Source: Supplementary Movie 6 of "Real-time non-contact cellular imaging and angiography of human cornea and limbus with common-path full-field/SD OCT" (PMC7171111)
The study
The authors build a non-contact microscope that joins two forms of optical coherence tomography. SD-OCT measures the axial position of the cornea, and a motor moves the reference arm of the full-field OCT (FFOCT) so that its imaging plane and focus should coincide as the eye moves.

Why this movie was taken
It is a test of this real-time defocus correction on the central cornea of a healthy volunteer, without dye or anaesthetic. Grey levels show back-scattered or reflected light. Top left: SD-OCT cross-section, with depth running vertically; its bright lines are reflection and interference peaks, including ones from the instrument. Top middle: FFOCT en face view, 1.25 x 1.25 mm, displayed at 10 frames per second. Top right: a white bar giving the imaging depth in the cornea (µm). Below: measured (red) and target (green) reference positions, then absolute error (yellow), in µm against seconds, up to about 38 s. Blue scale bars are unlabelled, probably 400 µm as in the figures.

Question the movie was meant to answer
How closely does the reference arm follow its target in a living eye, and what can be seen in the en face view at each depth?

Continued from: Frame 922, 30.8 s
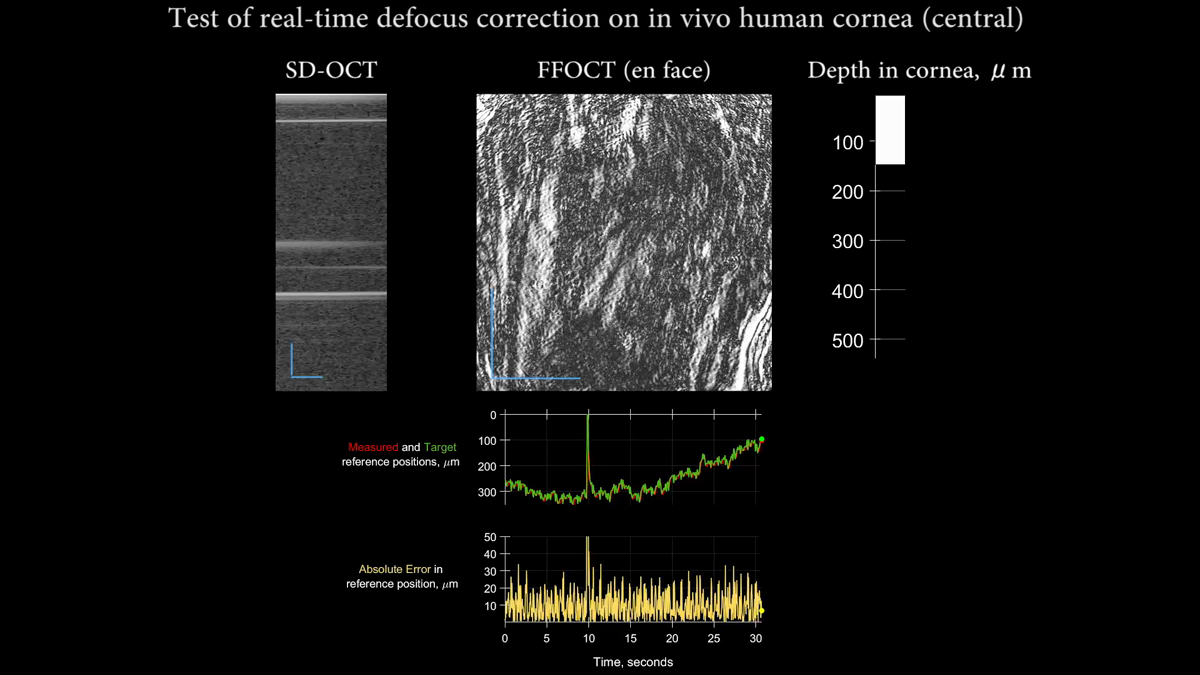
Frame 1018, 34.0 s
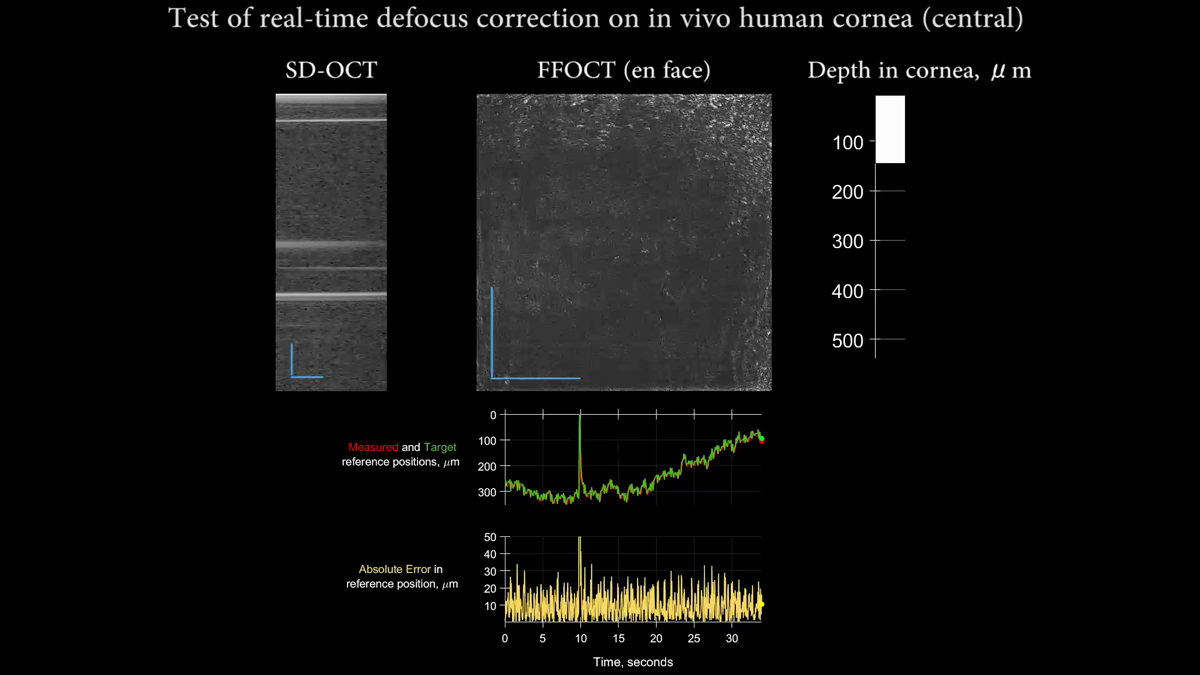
The eye's axial drift carries the optical plane through anterior stroma, labelled depth shallowing from about 150 to 107 µm before rebounding to about 145 µm. After a nearly empty field, dense profiles, probably keratocyte bodies linked by processes, appear at 31.4–31.6 s, near 137 µm and again near 120 µm. This fits the higher anterior keratocyte density known from other work, but stronger signal could contribute. The cells show with error near 14 and then 1 µm, and are lost near 107 µm, so interference phase or motion again sets visibility. No nerves or epithelial cells appear, so Bowman's layer was not clearly reached.

At 32.5 s the saturated streaks flood the field again. Their pattern is recognisably that of 30.5 s but displaced by about 40 µm, so it moves with the eye and cannot be a fixed instrument background. Together with corner fringes that strengthen as the plane shallows, this favours an out-of-focus reflection from the corneal front, the tear film or epithelial surface.

Now fine scatter brightens mainly along one edge and corner, leaving the centre sparse. Corneal curvature would make the periphery shallower, so this could be a different layer there, or keratocytes where signal overlap has shifted outward; no clear outlines decide.

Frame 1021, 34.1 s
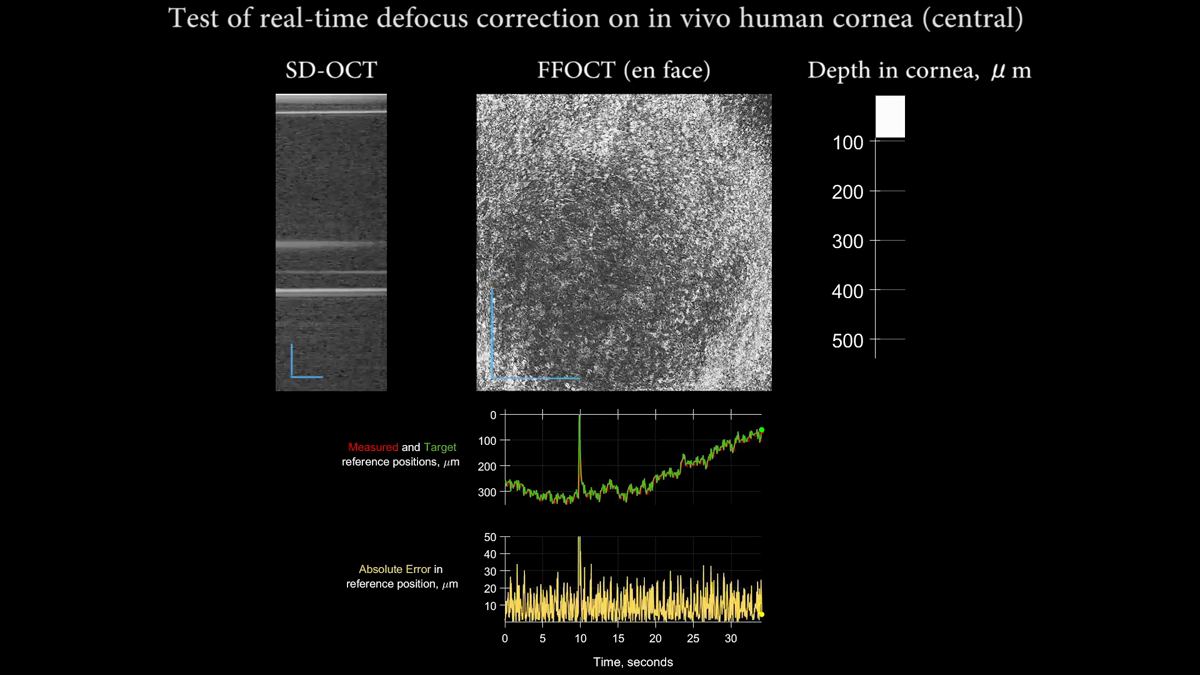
The eye's quick axial shift, with the target moving from about 95 to 60 µm in roughly 0.1 s, brings the optical plane toward the front of the cornea, and labelled depth falls from about 145 to 90 µm. Dense, short, granular scatterers replace a nearly empty field. No bodies, processes, nuclei or cell borders can be separated: they could be crowded keratocytes just behind Bowman's layer or, especially toward the shallower periphery, epithelium. The label cannot choose, since it has misplaced known boundaries by tens of micrometres. So sudden a field-wide brightening also suggests favourable interference phase or movement between the combined exposures.

The tissue is brightest around much of the periphery and dimmer near the centre. A flat plane cutting a normal anterior dome would lie some 20–25 µm shallower at the field edge, which strengthens the curvature reading of the previous rim over uneven signal overlap. The dark corner might then lie in a different layer, but signal loss is equally possible, and no sub-basal nerves appear.

Error rises to at least 20 µm, then falls to a few micrometres: the arm lags briefly and catches up.

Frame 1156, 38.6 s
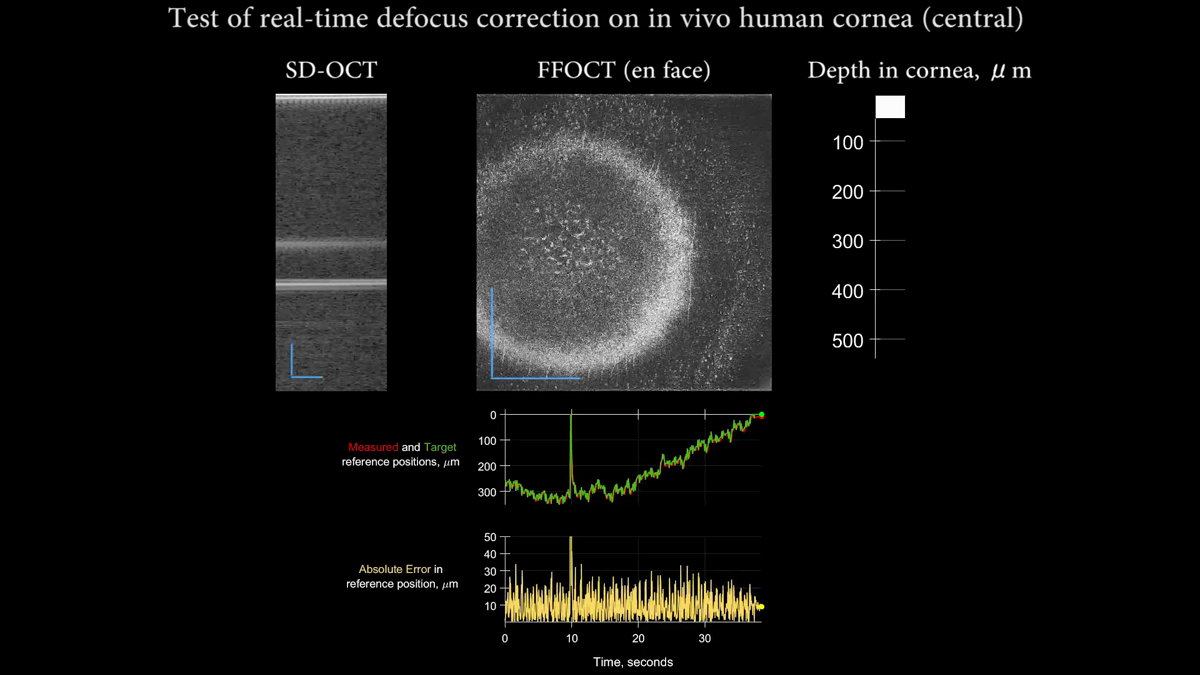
The eye's steady axial drift brings the plane to the corneal front, where one flat cut spans several layers of the dome. Branching networks around dark gaps, probably anterior keratocytes, return at 34.5, 35.1 and 35.9 s. At 36.4–36.5 s a granular disc about 0.2 mm in radius marks the apex of one layer, crossed by several fine, nearly parallel lines. These are probably sub-basal nerves, which lie between basal epithelium and Bowman's layer (PMC10279669). From 36.5 s a bright curved reflector edges the field, and at 37.3–37.5 s it becomes a saturated ring, then a saturated disc about 0.46 mm in radius. This is probably the tear film–epithelium surface, so granular tissue just inside it is probably epithelium, within some 20 µm of the surface.

Now the plane has moved deeper again: a central cluster of short bright bodies, probably anterior keratocytes, sits inside a dim zone, perhaps Bowman's layer, and a granular ring of about 0.44 mm radius with short fine lines at its outer edge. The ring is probably the nerve-bearing layer seen at 36.4 s, cut off its apex; no cell borders confirm this.

Since about 36.9 s the label has stayed near 53 µm while the target sits at zero, breaking their fixed ratio, so neither the label nor the 9 µm error can verify depth.

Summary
The living central cornea stays clear because orderly collagen scatters little light, leaving cells and boundaries to supply contrast. Nearly every change here is a change in the layer sampled or in signal visibility, not remodelling. The plane began in posterior stroma (0–1.9 s), where branching profiles are probably keratocytes. From 2.0 to 18.7 s it repeatedly crossed the curved endothelium–aqueous boundary, seen as fringed discs (17.8 s) and rings that often swung by about 20 µm within 0.1–0.2 s. At 9.7–10.0 s a blink or jerk probably threw the target off; it recovered within about 0.4 s. The plane then moved forward through stroma (about 19–36 s) to probable sub-basal nerves (36.4 s) and the tear film–epithelium surface (about 36.5–38.2 s). I called that slow advance eye drift, but the operator may have moved the microscope or head relative to it. Cells repeatedly vanished within about 0.1 s, as at 25.8 s, probably through interference or motion washout.

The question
The movie answers this partly. The arm follows its target with roughly 0.07 s lag, median error near 8 µm and error usually below 25 µm, with brief peaks near 34 µm; the exception is about 140 µm at 10.0 s. The en face view shows probable keratocytes in posterior, middle and anterior stroma (1.7, 25.7, 34.5 s), the probable back surface (11.7, 17.8, 18.7 s), probable sub-basal nerves as fine parallel lines (36.4 s), the front surface (37.5 s) and concentric anterior layers (38.6 s). It shows no endothelial mosaic. Low error does not guarantee visible cells (25.8 s). The depth label is a fixed multiple of the target until about 36.9 s, when tracking stops reporting depth; equal-sized rings of the back surface carry labels from about 420 to 505 µm. Precise layer depths and optical focus are therefore unverified.

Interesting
First, the target oscillates at about 1.1 Hz, with higher harmonics, throughout the 38 s, and absolute error recurs at about 2.2 Hz, twice that rate. A second recording of a central cornea shows nearly the same frequency. This fits a pulse near 67 beats per minute moving the eye or head by several micrometres, which the lagging arm misses on each rise and fall. Confidence is moderate, since no pulse was recorded. A simultaneous pulse trace, and the same test on a still model eye, would settle it.

Second, at 38.6 s a central cell cluster lies within a dim zone and a granular ring. One flat plane may cut anterior keratocytes, acellular Bowman's layer and the sub-basal plexus or basal epithelium; fine lines in a similar layer at 36.4 s support this order. Confidence is moderate for the order, lower for each identity. Fine depth stacks with confocal microscopy could test it.

Third, oblique bands persist when cells vanish (25.8 s) and flood the field at 30.5 and 32.5 s with one pattern displaced by about 40 µm. They therefore travel with the eye, and they strengthen toward the front, which favours an out-of-focus surface reflection over instrument background; stromal striae remain possible. Confidence is moderate. Blocking the surface reflection, or imaging before and after a drop that smooths the tear film, would distinguish these.

